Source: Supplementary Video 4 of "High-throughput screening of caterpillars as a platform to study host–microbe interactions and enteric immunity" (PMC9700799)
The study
The authors image larvae of the tobacco hornworm Manduca sexta with CT, MRI and PET, to test them as a model for gut inflammation and host–microbe interactions.

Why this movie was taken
It belongs to the validation of contrast-enhanced imaging. A larva is filmed by µMRI (greyscale; brighter means more signal) before and after contrast agent is injected into the dorsal vessel, the insect's heart equivalent. The circulation is open. Four cine loops play side by side, headed pre CM, CM, 2 min post CM and 4 min post CM (CM, contrast medium, is the contrast agent). The pointer lines and words are the authors' annotations. The agent is probably Gd-BOPTA, as in the paper's other MRI work. Larval stage, any treatment, image plane, frame interval and scale are not stated for this movie; the view looks lengthwise. The dark horizontal band is not explained.

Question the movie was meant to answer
Where does the injected agent go in the larva, and how does the signal differ between the four time points?

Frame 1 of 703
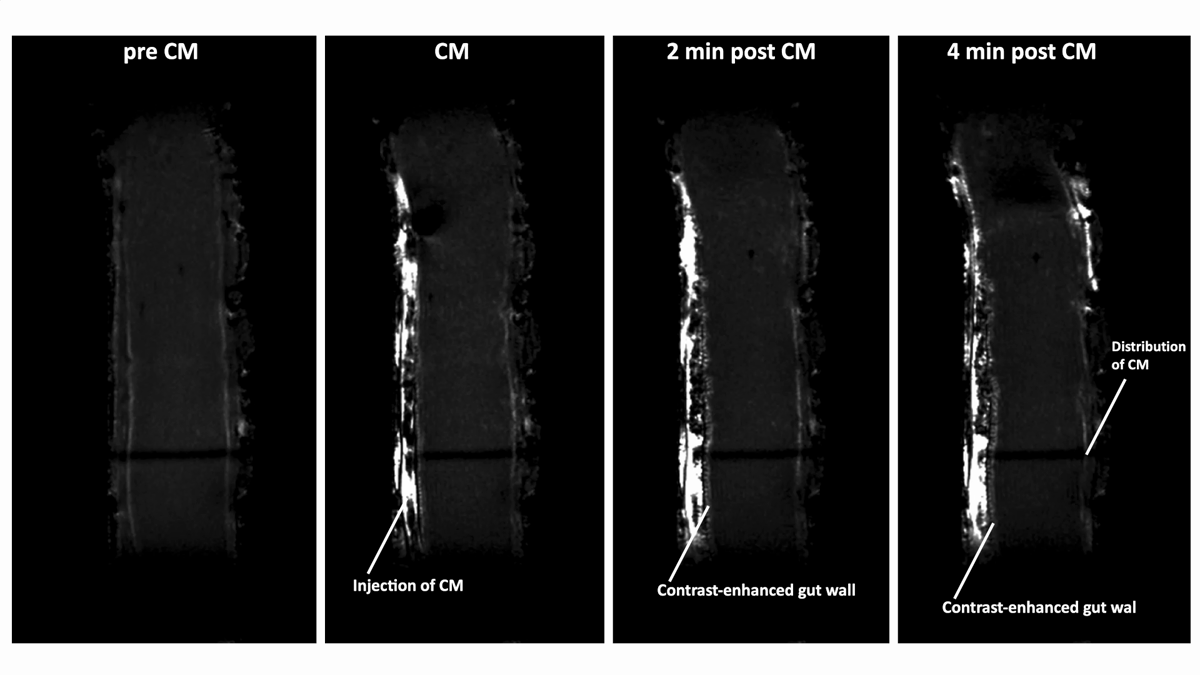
A hornworm larva is essentially a tube within a tube: a large gut runs through a hemolymph-filled body cavity, the haemocoel, enclosed by the body wall. In insects generally, the dorsal vessel contracts in waves that drive hemolymph forward, empties near the head, and lets it seep back among the organs, bathing the gut's outer (basal) face directly. Contrast agent placed in this stream, probably a gadolinium chelate that brightens nearby water, therefore tests both circulation and the gut epithelium as a barrier.

Before injection, the gut contents give a weak, even signal edged by a faint wall. During injection, agent already runs nearly the length of the injected, presumably dorsal, flank in patchy streaks, probably vessel and adjoining hemolymph spaces divided by tissue. By 2 minutes the enhanced zone looks broader in places, and the neighbouring gut wall stands out as a finely beaded border, perhaps folded epithelium. By 4 minutes strong signal also reaches the opposite flank, but mainly near one end, which would fit hemolymph leaving an anterior vessel opening if that end is the head. The lumen shows no obvious brightening, so little detectable agent has crossed the gut wall.

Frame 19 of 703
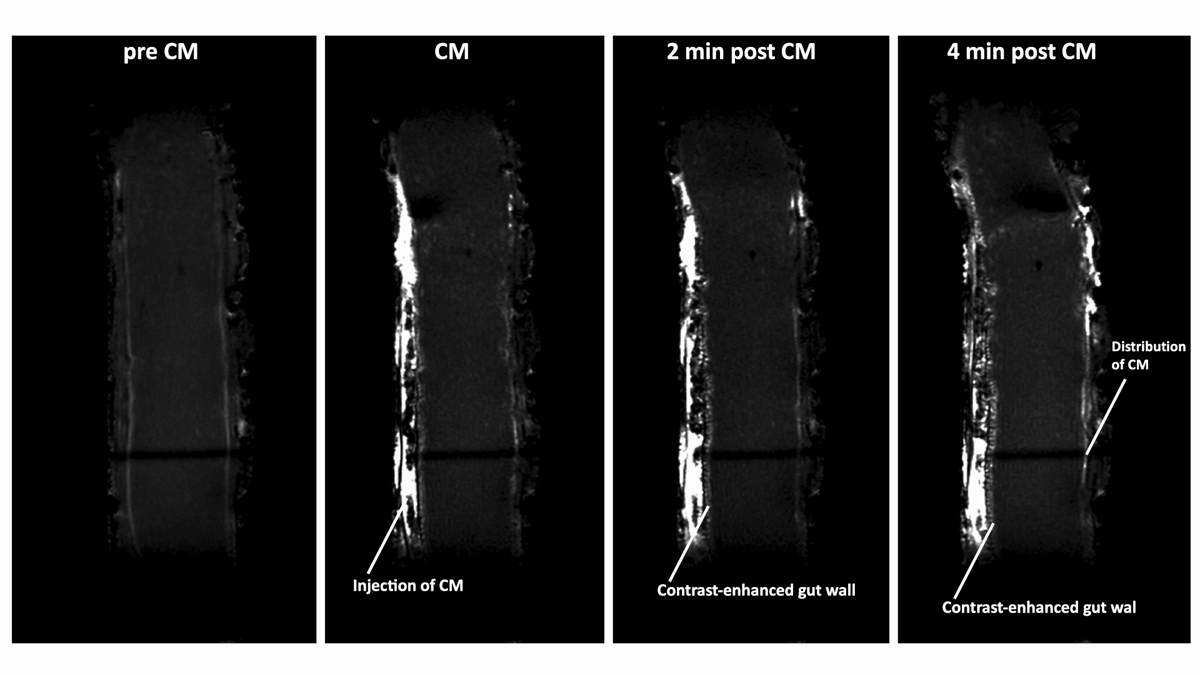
The hemolymph is carrying agent around the gut and then back along the opposite flank, as expected of an open circulation. In the 4 min loop the strong opposite-flank signal, at first confined to one end, lengthens into a broken line running toward the other end, with a fainter trace beyond it. This supports the idea that agent crosses near one end, probably the head, and drains back through the haemocoel.

Small bright spots at that end of the opposite flank flare, fade and return brighter in the 2 min loop, and fainter ones appear in the CM loop. Some agent may arrive earlier than I suggested, with pulsed hemolymph or tissue shifting through the plane deciding when it is seen.

During injection, agent fills a nearly continuous stretch near the same end, while a rounded signal void at the gut edge beside it shrinks almost to nothing. It could be concentrated agent diluting or an air bubble leaving the plane. At 4 min that end of the body bends, the injected flank there dims and a dark patch lies across the gut at the bend, so movement may contribute. The lumen further tailward brightens by roughly a third, evenly across its width and only to just above the pre-injection level, so motion or noise explains this better than agent crossing the wall.

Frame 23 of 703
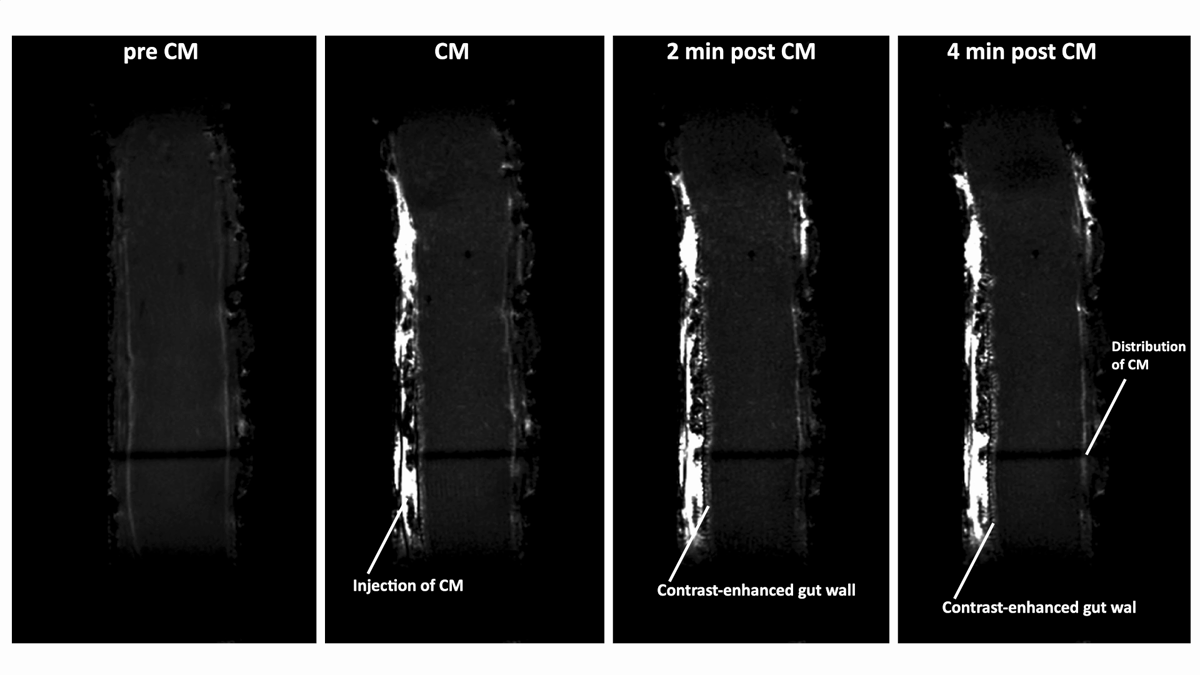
The larva seems to move hemolymph partly by bending its body as well as by pumping. In the 4 min loop, while the larva is still bent, agent extends a little further along the opposite flank, near the labelled distribution site. Bending could push hemolymph through the haemocoel, although tissue rolling through the image plane would look similar.

The larva then appears straight again, with the injected flank bright and the opposite-flank signal back near one end. This closely matches the opening view, so the cine has most likely restarted; agent has probably not retreated.

At 2 min, the opposite-flank spot lengthens into a streak and persists, which fits agent accumulating there better than a brief pulse. The CM spots, however, fade together with a dark patch in the nearby gut, so my suggestion of early arrival during injection is weaker: movement may explain them. The lumen remains unenhanced beside the beaded gut wall.

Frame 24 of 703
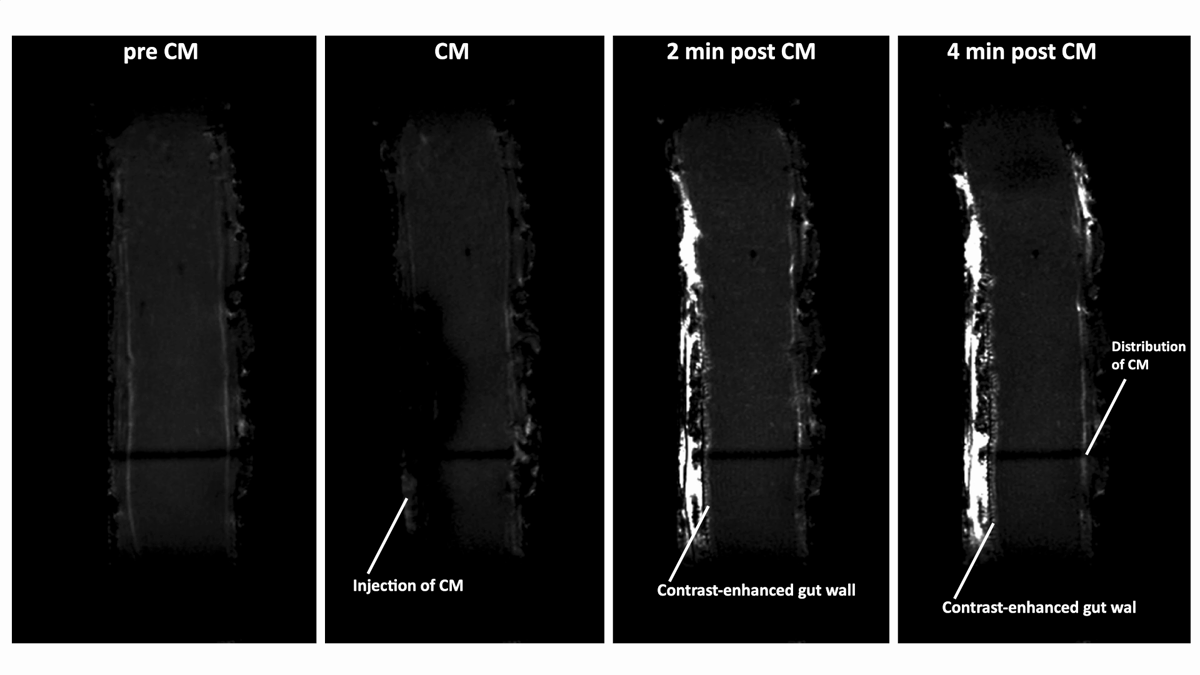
The injected flank most likely appears here at an earlier stage of delivery, before agent has visibly spread. In the CM loop, strong enhancement disappears along the whole flank in one step, leaving faint outlines near one end that resemble the pre-injection larva. Hemolymph could hardly clear the agent that abruptly, so the cine has probably restarted.

A signal void far larger than the earlier spot at the gut edge now covers that flank from mid-body to the tailward end of the view, and cuts into the gut image. The gut itself has probably not collapsed. Very concentrated gadolinium can suppress nearby MRI signal before dilution turns it bright; a needle, cannula or air bubble could do the same, and one frame cannot separate these.

At 2 min, the opposite-flank streak drops to small spots while the injected flank stays bright. Another restart is likely, although movement through the plane is possible, so this does not show agent draining away. My first note's extensive flank signal during injection probably belonged to a later phase than this one.

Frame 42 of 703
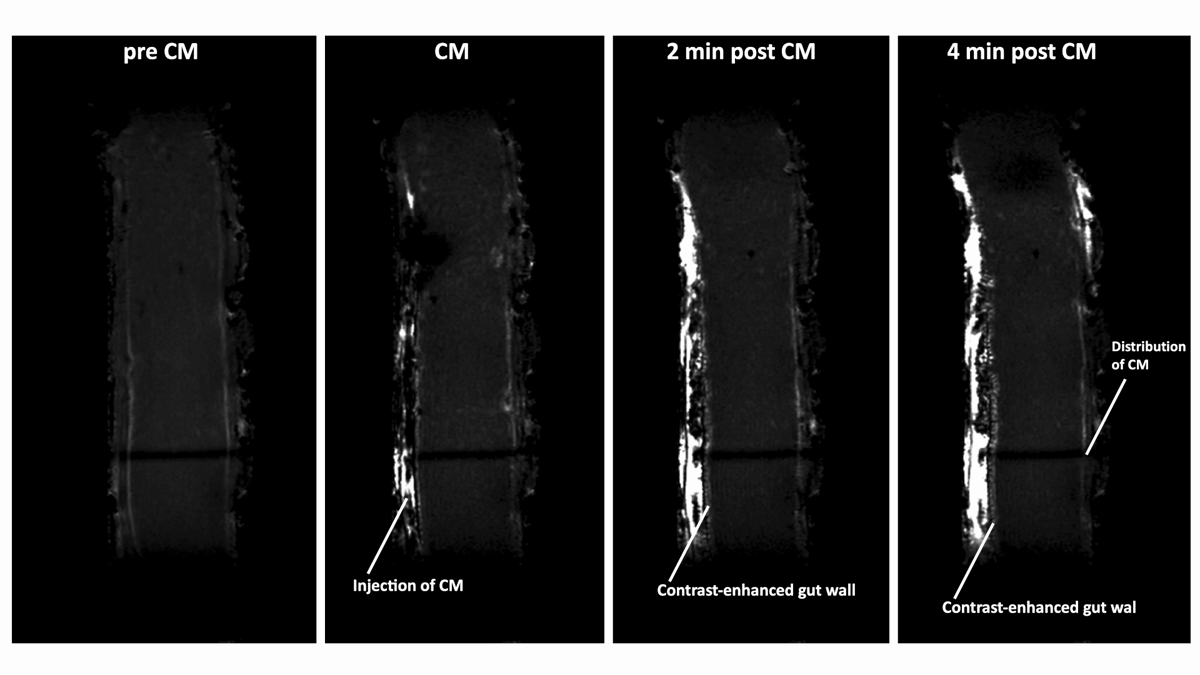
Hemolymph is probably carrying the injected bolus away from the injection site along the injected flank, presumably through the dorsal vessel. In the CM loop, the signal void moves from mid-body toward the far end and shrinks. Bright streaks appear first near the injection site, then extend behind the void, and by the end a bright patch lies ahead of it.

Concentrated gadolinium suppressing signal at its core and brightening it where diluted would explain this sequence. A travelling air bubble could also make the void, with agent around it, but a fixed needle or cannula now looks unlikely. Insect dorsal vessels usually pump headward, and in mosquito larvae they pump only that way [PMC5027632], so the far end is probably the head. The gut reappears intact as the void passes, so its apparent indentation was signal loss.

At 2 min, the opposite-flank spots mostly fade while the injected flank stays bright. If that loop has restarted, this fading comes before the streak in real time and does not count against later accumulation there. At 4 min, the bright opposite-flank line persists near the probable head as that end bends.

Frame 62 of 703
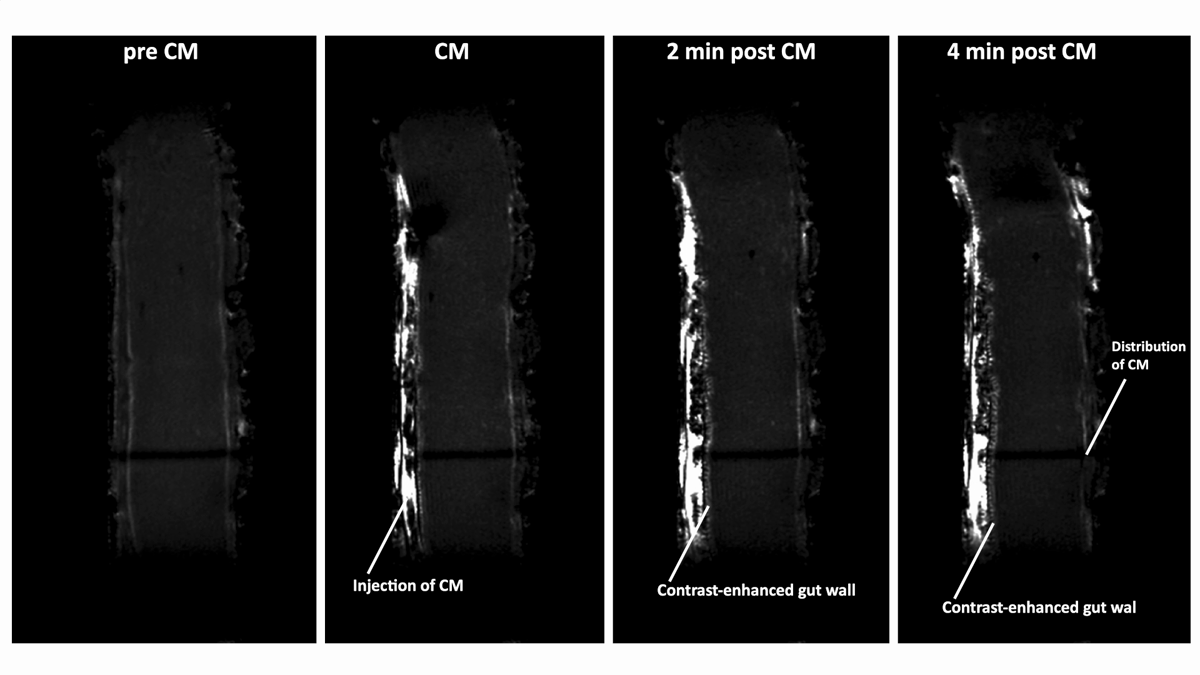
Hemolymph now spreads the agent along nearly the whole injected flank, though not in one smooth advance. In the CM loop, the bright patch ahead of the signal void fades while the mid-body streaks behind it hold steady and the injection site stays brightest. Signal then rises ahead of the void, behind it and along mid-body together, merging into an almost continuous band reaching toward the probable head. A lull in flow past the void could cause the stutter, but the near-simultaneous rise suggests that tissue or the void also shifts through the image plane.

The void slows, creeps only slightly further headward and lingers at the gut edge while bright agent fills the flank beside it. This weakens my concentrated-core explanation, since mixing should have brightened the core; a trapped air bubble now fits better.

The extensive filling supports placing the opening CM view late in delivery. At 2 min the flank changes little. At 4 min, the injected flank loses signal abruptly at mid-body and then progressively toward the bent end, a dark patch deepens across the gut at the bend, and the opposite-flank line lengthens slightly tailward near the end. An abrupt loss fits displaced tissue better than drainage. The rest of the gut lumen remains unenhanced.

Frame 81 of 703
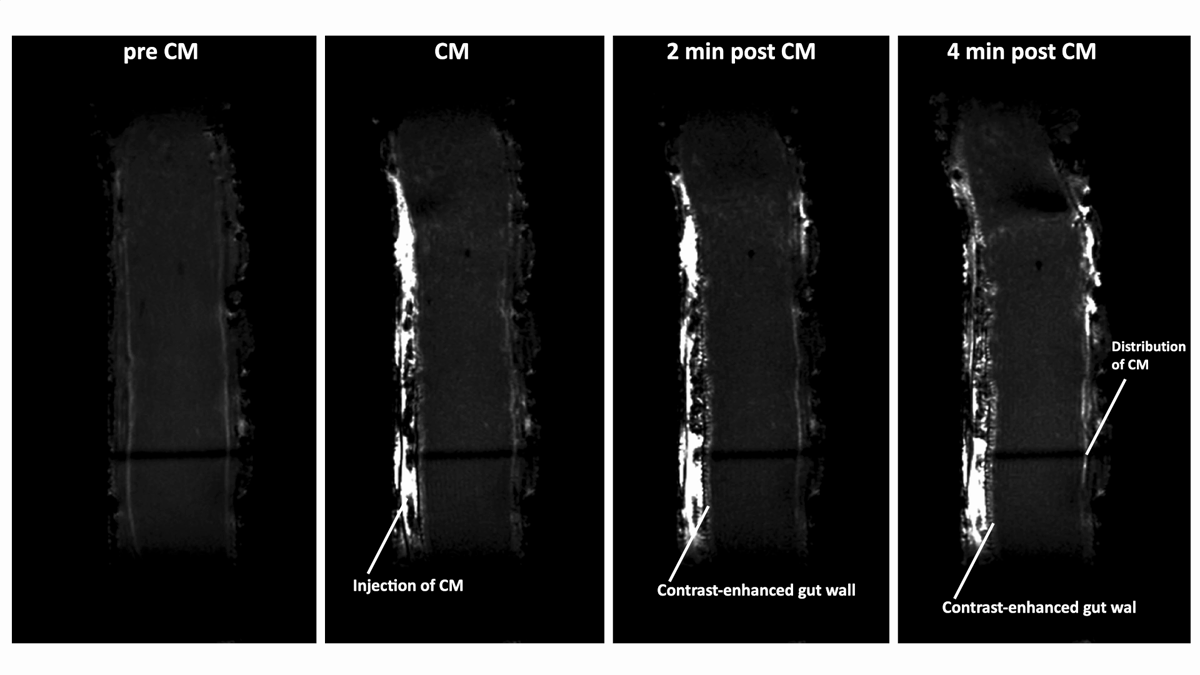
Hemolymph is now carrying agent farther along the flank opposite the injection. In the 4 min loop, the bright line lengthens tailward in patches, and a thin streak shows beside the distribution pointer and just beyond the dark band. The injected flank thins at the same time from the bent end to mid-body but stays bright tailward. Agent is probably draining back through the haemocoel, although the continuing bend could also bring different tissue into the plane.

During injection, agent fills the probable head end of the injected flank as a broad, solid patch, and the neighbouring gut border begins to look beaded along much of its length. Agent may therefore reach the outer folds of the gut wall before the injection loop ends. The signal void holds its place, then shrinks to a faint smudge. My preference for an air bubble is therefore weaker: dilution of a concentrated core fits again, though a bubble could have left the plane.

At 2 min, opposite-flank spots come and go, ending brighter. Some agent has probably reached that side, with pulsed flow or body movement changing what is sampled. The 4 min lumen tailward of the bend brightens modestly and evenly as the larva bends, ending just above the pre-injection level, which is more likely motion or noise than agent crossing the gut wall.

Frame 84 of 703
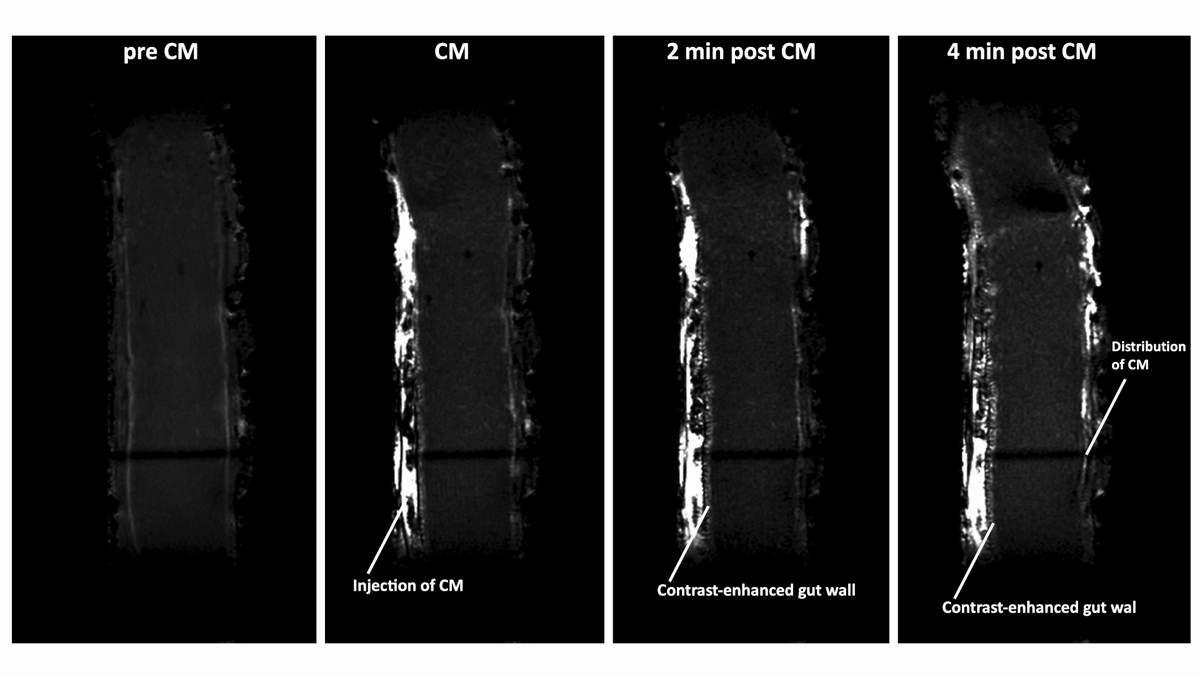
The hemolymph keeps delivering agent to the flank opposite the injection. In the 4 min loop, the faint streak beside the distribution pointer brightens, then persists as a separate segment just headward of the dark band, while the thin trace beyond the band gains little. Agent is probably filling haemocoel spaces that tissue partly separates, which would explain a patchy line without a smooth front.

The injected flank regains some bright streaks from near the bend to mid-body although the body stays bent. Its earlier thinning was therefore probably not simple emptying; pulsed flow or tissue shifting through the plane could explain both changes.

During injection, the smudge left by the signal void fades further while the flank stays filled, compatible with dilution or with a bubble leaving the plane. Faint spots appear on the opposite flank near the probable head, too weak to establish early arrival. At 2 min, the opposite-flank streak persists and strengthens slightly tailward. The lumen still shows no clear enhancement.

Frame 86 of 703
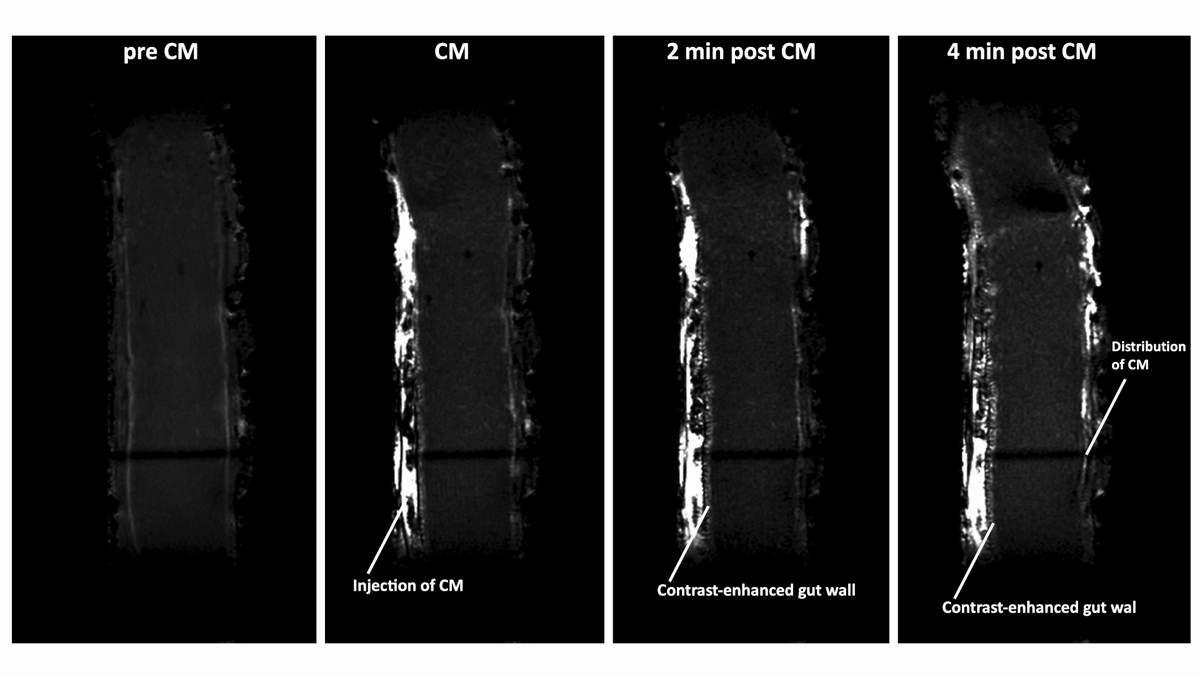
The hemolymph shows no visible redistribution of agent over this short interval. In all three loops with agent, the bright segments along both flanks keep their extent and the gut lumen stays unenhanced, while the 4 min larva holds its bend. This does not show that the dorsal vessel has paused, because two movie frames may simply repeat one MRI image, and the true interval between images is not stated. The unchanged view therefore neither strengthens nor weakens the case for drainage along the opposite flank.

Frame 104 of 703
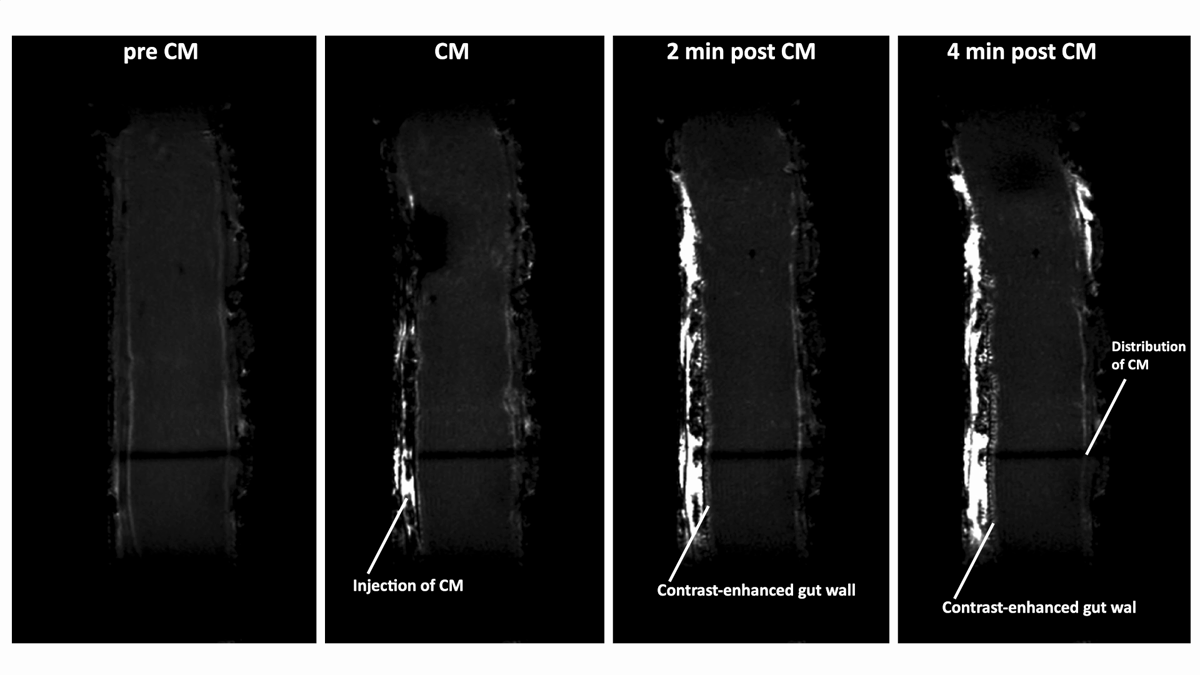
The hemolymph is carrying the early bolus headward again, but almost certainly as a replay. All three loops with agent return abruptly to earlier states: the injected flank loses most of its signal in the CM loop, the 2 min opposite-flank streak fades, and the 4 min larva straightens with its opposite-flank line confined to the probable head end. The repeated sequence is therefore not independent evidence of flow, and the agent has not really cleared.

In the CM loop, the signal void withdraws from the injection site and moves steadily headward with a changing, lobed outline, becoming more compact on the way. Streaks trailing it from the injection site brighten, dim and return, with fainter ones appearing ahead of it. Pulsed dorsal vessel flow could produce this, as could tissue shifting through the plane.

The lobes suggest several signal-suppressing sources, perhaps air bubbles or pockets of concentrated agent. Gut signal recovers behind them, and the lumen shows no lasting enhancement.

